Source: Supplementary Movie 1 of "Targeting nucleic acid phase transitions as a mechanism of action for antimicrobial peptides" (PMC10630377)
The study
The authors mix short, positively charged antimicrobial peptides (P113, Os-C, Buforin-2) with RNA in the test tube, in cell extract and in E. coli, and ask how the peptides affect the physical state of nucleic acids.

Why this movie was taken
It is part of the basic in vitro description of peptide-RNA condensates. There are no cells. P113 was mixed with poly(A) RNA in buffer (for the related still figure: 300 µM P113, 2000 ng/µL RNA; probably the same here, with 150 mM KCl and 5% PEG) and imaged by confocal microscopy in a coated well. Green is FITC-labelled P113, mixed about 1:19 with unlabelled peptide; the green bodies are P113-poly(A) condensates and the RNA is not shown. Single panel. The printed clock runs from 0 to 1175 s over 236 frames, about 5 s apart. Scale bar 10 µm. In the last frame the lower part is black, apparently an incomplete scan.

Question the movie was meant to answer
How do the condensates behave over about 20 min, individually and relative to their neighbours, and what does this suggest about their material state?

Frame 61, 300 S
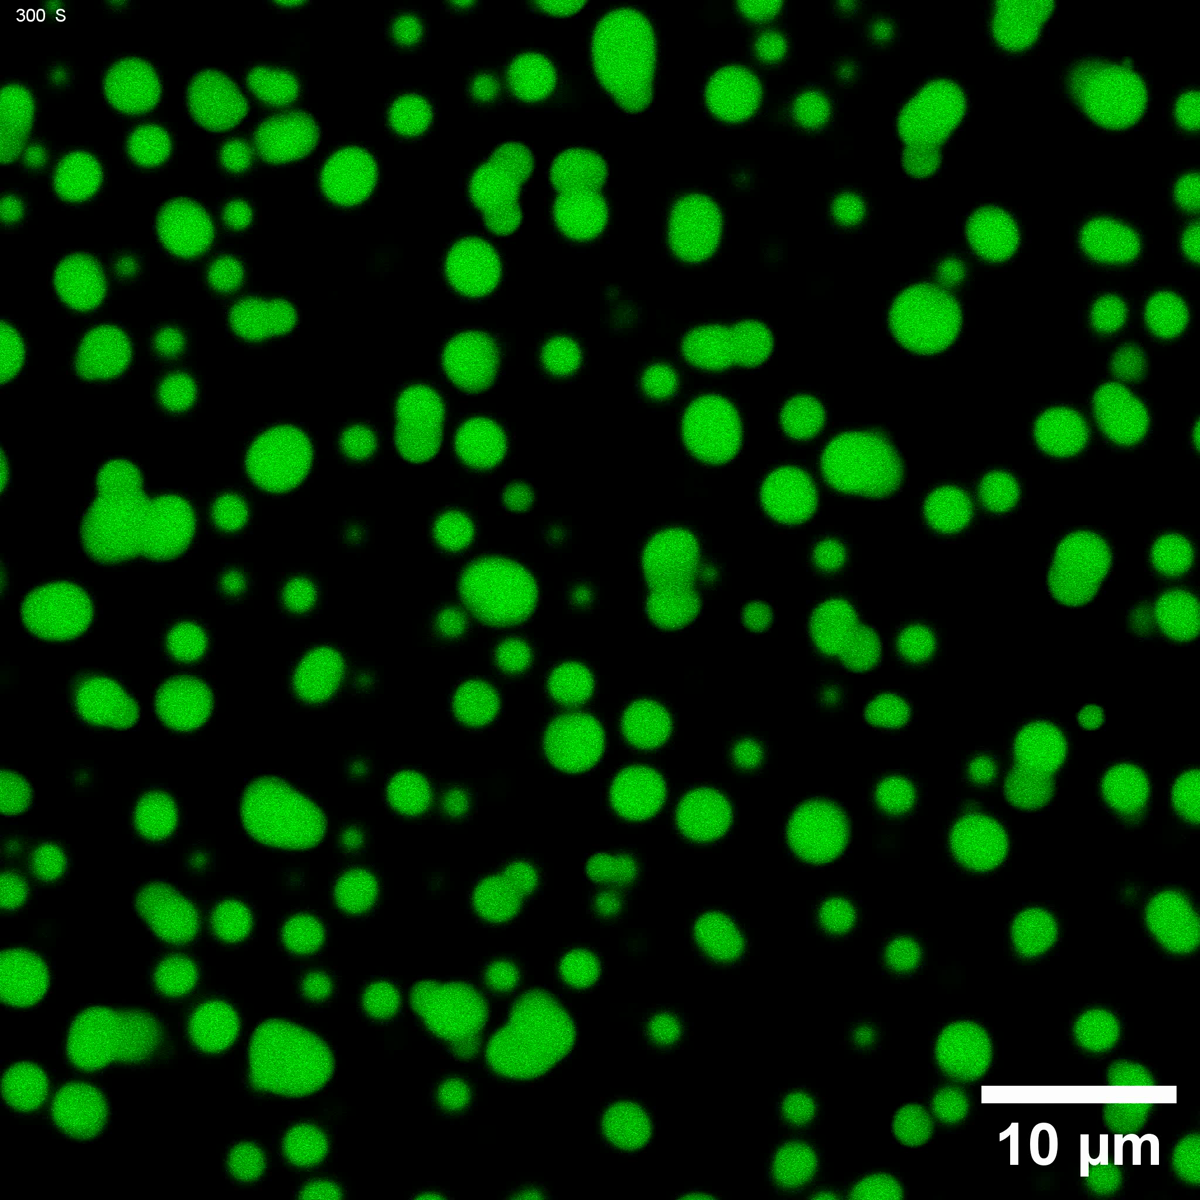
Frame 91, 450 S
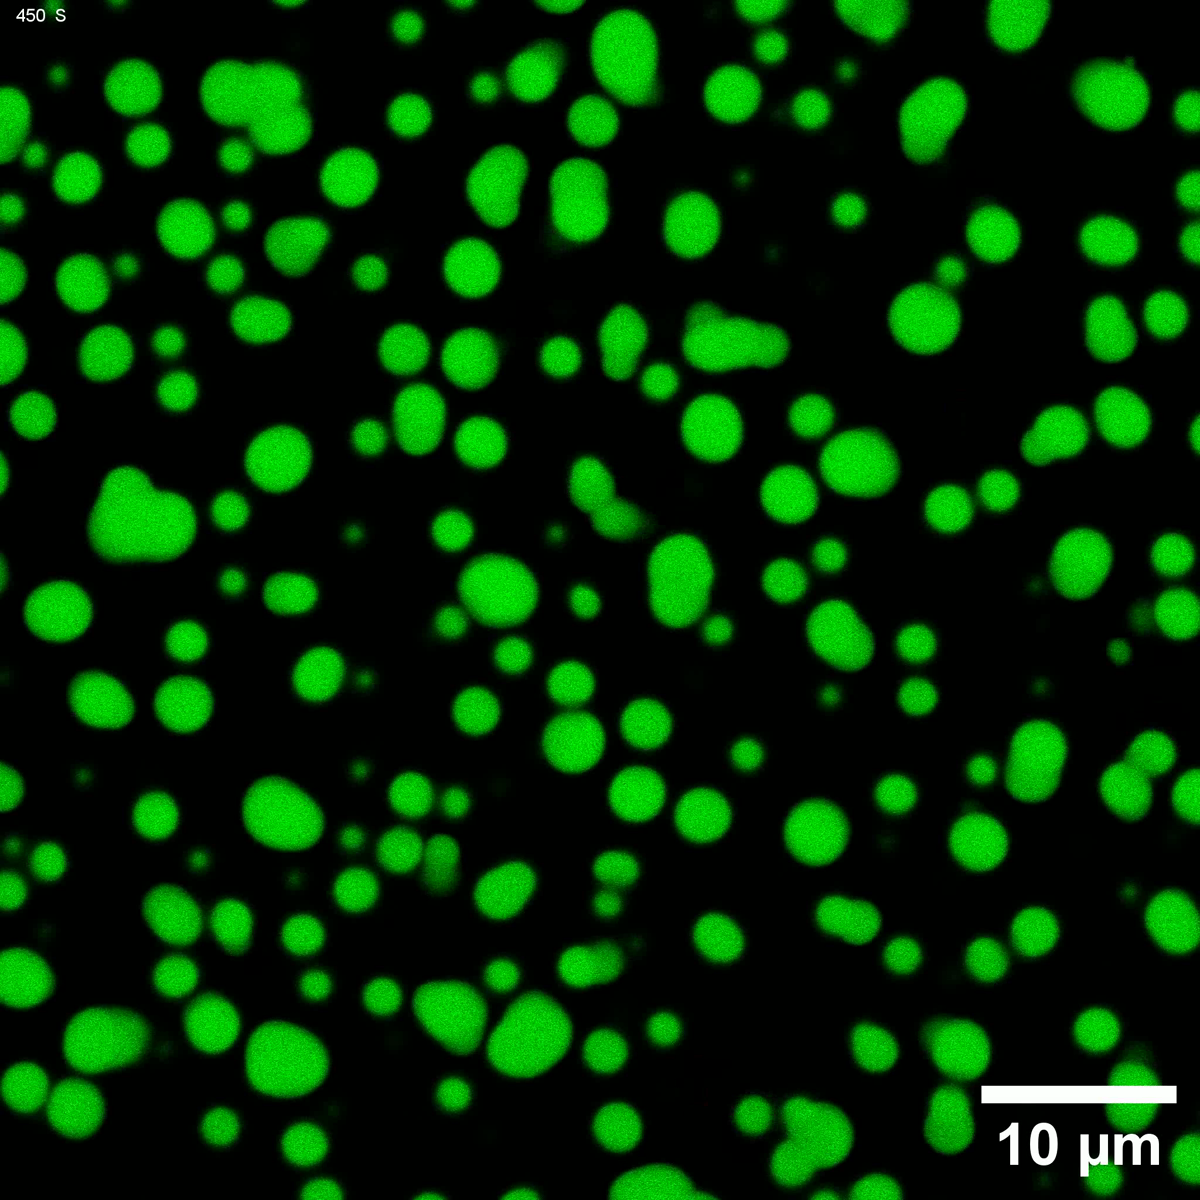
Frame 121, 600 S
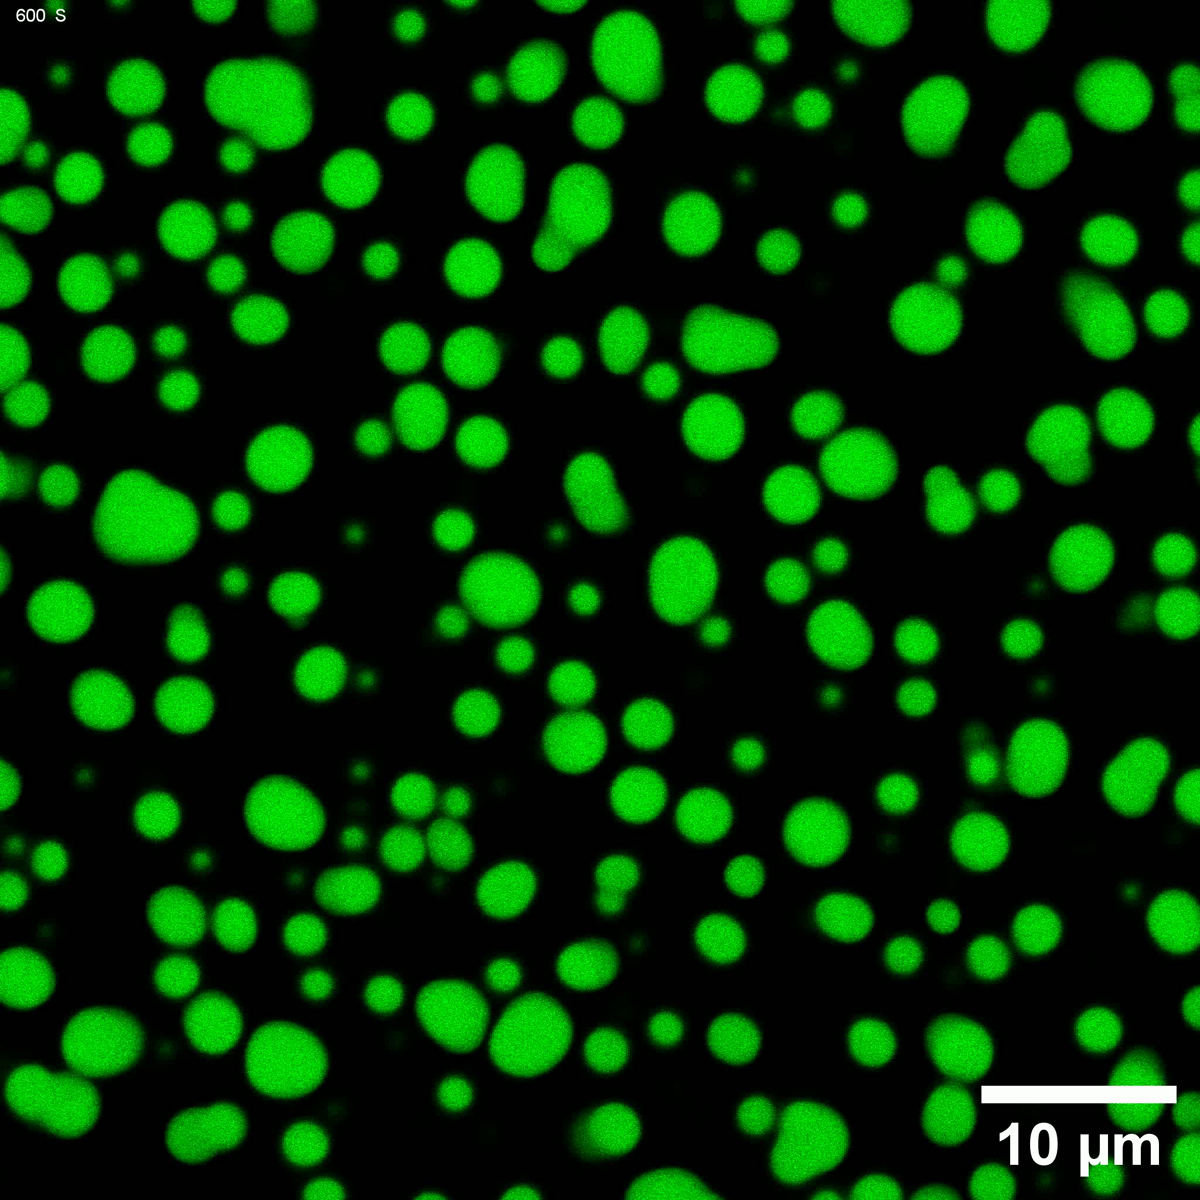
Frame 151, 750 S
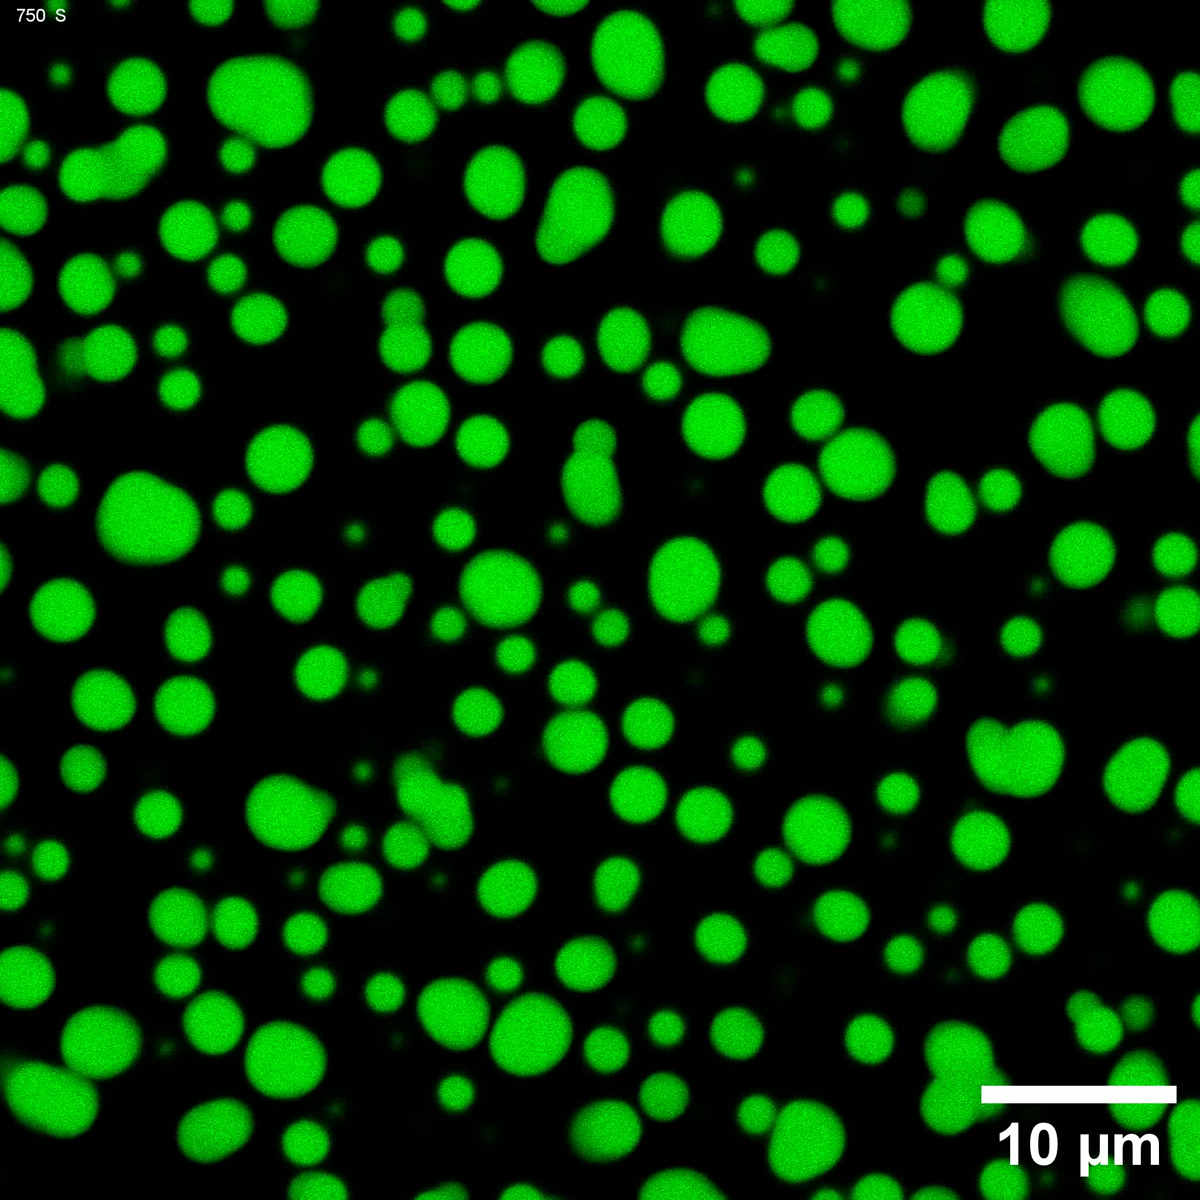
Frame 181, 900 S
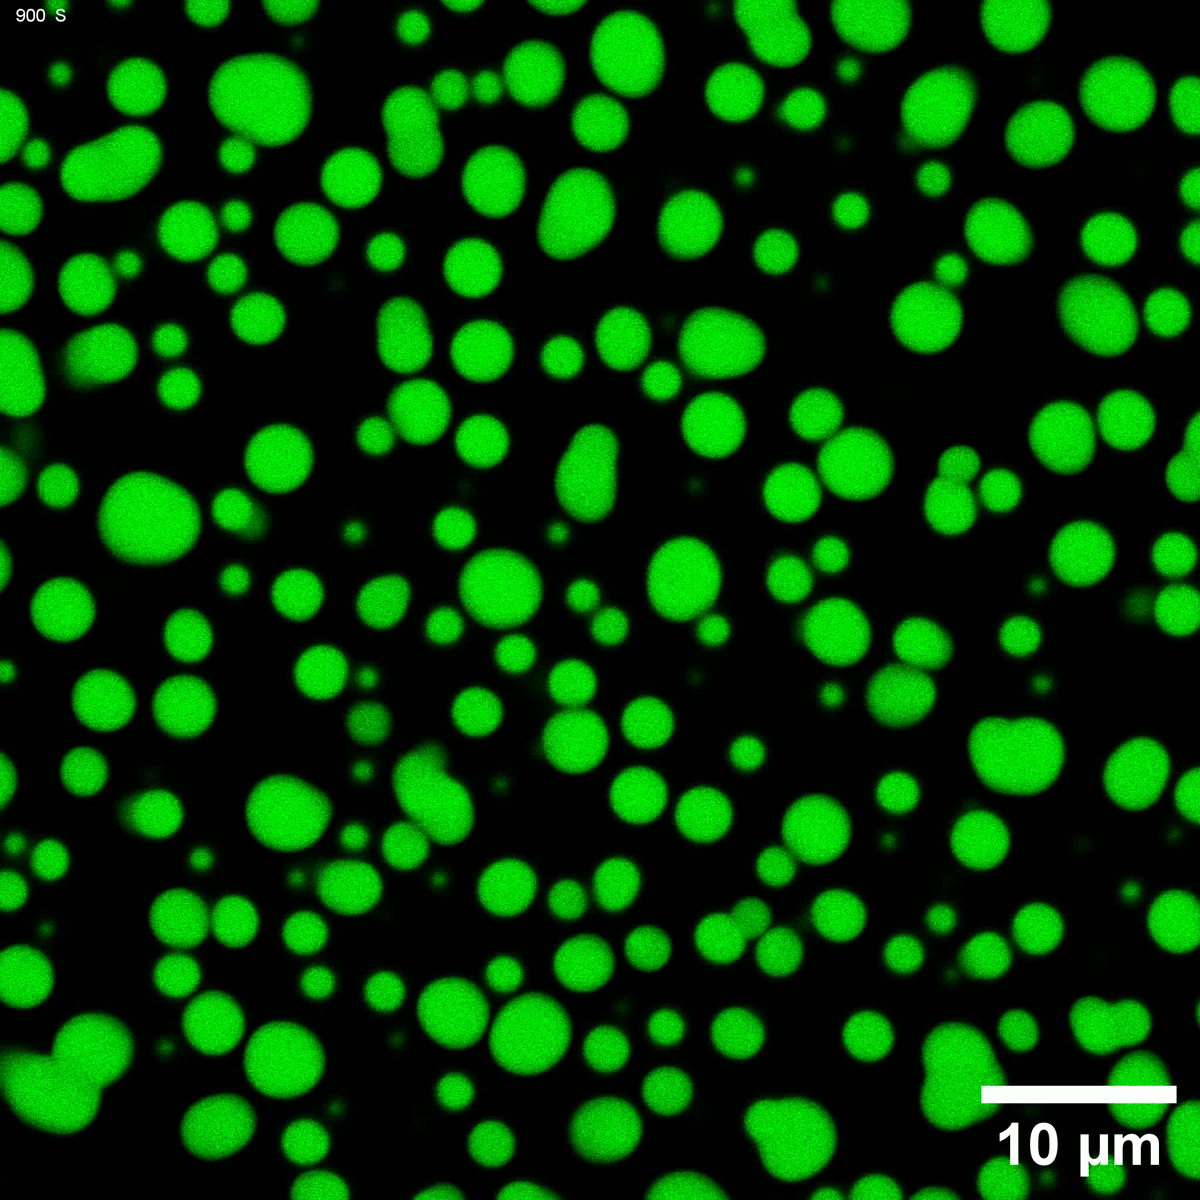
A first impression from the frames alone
Newly landed droplets mostly move toward the nearest resident before or during contact. In the close-ups, many dim newcomers shift by roughly 0.6-2.5 µm between successive sampled frames, usually toward an established condensate, and some stop against it without fusing (189-202, 229-235). Free diffusion should show no direction, and sliding off a resident's shoulder should carry a newcomer away. For those that fuse, the neck could pull them in, but this cannot explain the unfused ones. Possible causes are flow or a solute gradient around residents, capillary attraction through a thin wetting film on the well, or selection, since newcomers close to residents attract the eye. At least one early newcomer above the central oval (frames 1-7) moved slightly away, so the bias is unproven. Positions were judged by eye.

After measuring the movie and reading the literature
Landing droplets are not drawn to their neighbours
Newly landed peptide-RNA droplets do not head for the nearest droplet before contact (only 37 of 101 did on their first step); they wander until they touch a neighbour or stick to the glass, and judging only those that end up touching makes them look attracted.

The claim is that newly landed condensates head for the nearest resident before or during contact. The tests needed are direction before contact, a control that such a bias would be seen, and correction for selecting those that touch. All three were run. A z-stack, needed to see approach from above, does not exist.

Direction came out against the claim. Of 115 newcomers first seen clear of residents, 101 could be followed and 37 of those stepped toward the nearest one; even if all 14 lost ones had gone inward, that is 51 of 115. An injected pull of 0.2 µm per step would have been found with 99% power. Movies 2 and 3, with other peptides, show 239 of 451 and 51 of 93 toward, but there 429 of 880 and 31 of 124 newcomers were lost after one frame, so they are weaker evidence.

The motion in Movie 1 is not perfectly random either. The first two steps lean away from residents (P=0.007 and 0.027), later steps do not, and the other movies do not repeat it. Sliding off a resident's flank or a focus effect would fit; neither could be tested.

Why did it look like attraction? Among 64 newcomers that eventually touched, 57 had moved toward the resident they touched. An unbiased simulated walk gives 95%. Looking at those that end in contact therefore creates the impression by itself. That walk also reaches contact about as often as the real droplets (86% against 52 of 64) and as fast. On contact the step falls from 0.44 to about 0.1 µm within three frames; of 64 long tracks 37 stopped in contact, 22 stopped alone on the glass and 5 kept moving. Inward creep after contact is small. Early in the movie more newcomers are in contact at first sight than random landing predicts (0.60 vs 0.44), later not.

Seen: movement of about half a micrometre per frame, capture on contact, no inward bias. Inferred: thermal wandering and sticking. Not excluded: a pull well below 0.1 µm per 5 s.

The paper reports fusion, and its Fig. 2b starts with a touching pair; Supplementary Figs. 3-4 and the movie list add nothing on approach. The nearest opened paper, PMC12291466, tests condensate growth against diffusion-limited collision; PMC10402192 and PMC10439220 show directed motion under conditions not described here. What remains is a negative result, scored low.

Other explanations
1. Attraction through flow, solute gradient or wetting film: a pull of 0.2 µm per 5 s is excluded in Movie 1; 0.1 µm is unlikely (70% power, and the measured sign is opposite). Likelihood 0.03.
2. Selection of newcomers that end in contact: 57 of 64 versus 95% for an unbiased walk, so conditioning alone suffices. That the reader did this is inferred. 0.85.
3. Neck pull after contact: small inward creep seen, the centroid is approximate there. Real but minor; cannot explain motion before contact.
4. Sliding off a resident's flank, or weak repulsion, for the early away bias: 37 of 101, confined to the first two steps, strongest at gap 0.6-1.2 µm (9 of 33 toward). Sliding down from above fits the early timing and the early excess of contacts at first sight, but needs a z-stack. Measurement bias as a droplet comes into focus is also possible. Sliding or focus 0.8, repulsion at a distance 0.05; absent in Movies 2 and 3.
5. Uniform flow or drift: mean newcomer vector at most 0.09 µm per axis over lags 1-24 in Movie 1, field shift <1 px per 20 frames. Excluded there. Movie 3 had up to 0.27 µm in y, cause unknown.

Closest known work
PMC10630377 (source, opened): same droplets; reports fusion after contact; approach not analysed.
PMC12291466 (opened, passages): tests growth of PopZ condensates against diffusion-limited collision (Smoluchowski) and rejects coalescence as dominant; same random-collision framework, no approach directions on a surface. Nearest.
PMC10402192 (opened, passages): peptide-ssDNA condensates migrate up an imposed NaCl gradient; a known route to directed motion, no such gradient is described here.
PMC10439220 (opened, passages): millimetre droplets on oil-impregnated surfaces attract through wetting ridges; not seen here.
PMC12262706 (search entry only, not opened): Brownian motion of whole condensates in vitro.
Left as new: only the negative count for this movie and an unexplained early away bias, neither a new principle.

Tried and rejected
First tracker run gave no output and was rewritten; a first montage failed and was remade, where 12 random tracks followed real newcomers. One script failed on a syntax error and was replaced by a check. My earlier wording, "random directions", is withdrawn for Movie 1: the first two steps lean away from residents. Apparent attraction at longer lags in Movies 2 and 3 disappeared when tracks were cut at first contact. The difference-image centroid hides the part over a resident, so contact measurements are approximate. Not tested: detection thresholds other than the one used, z motion, later parts of Movies 2 and 3.

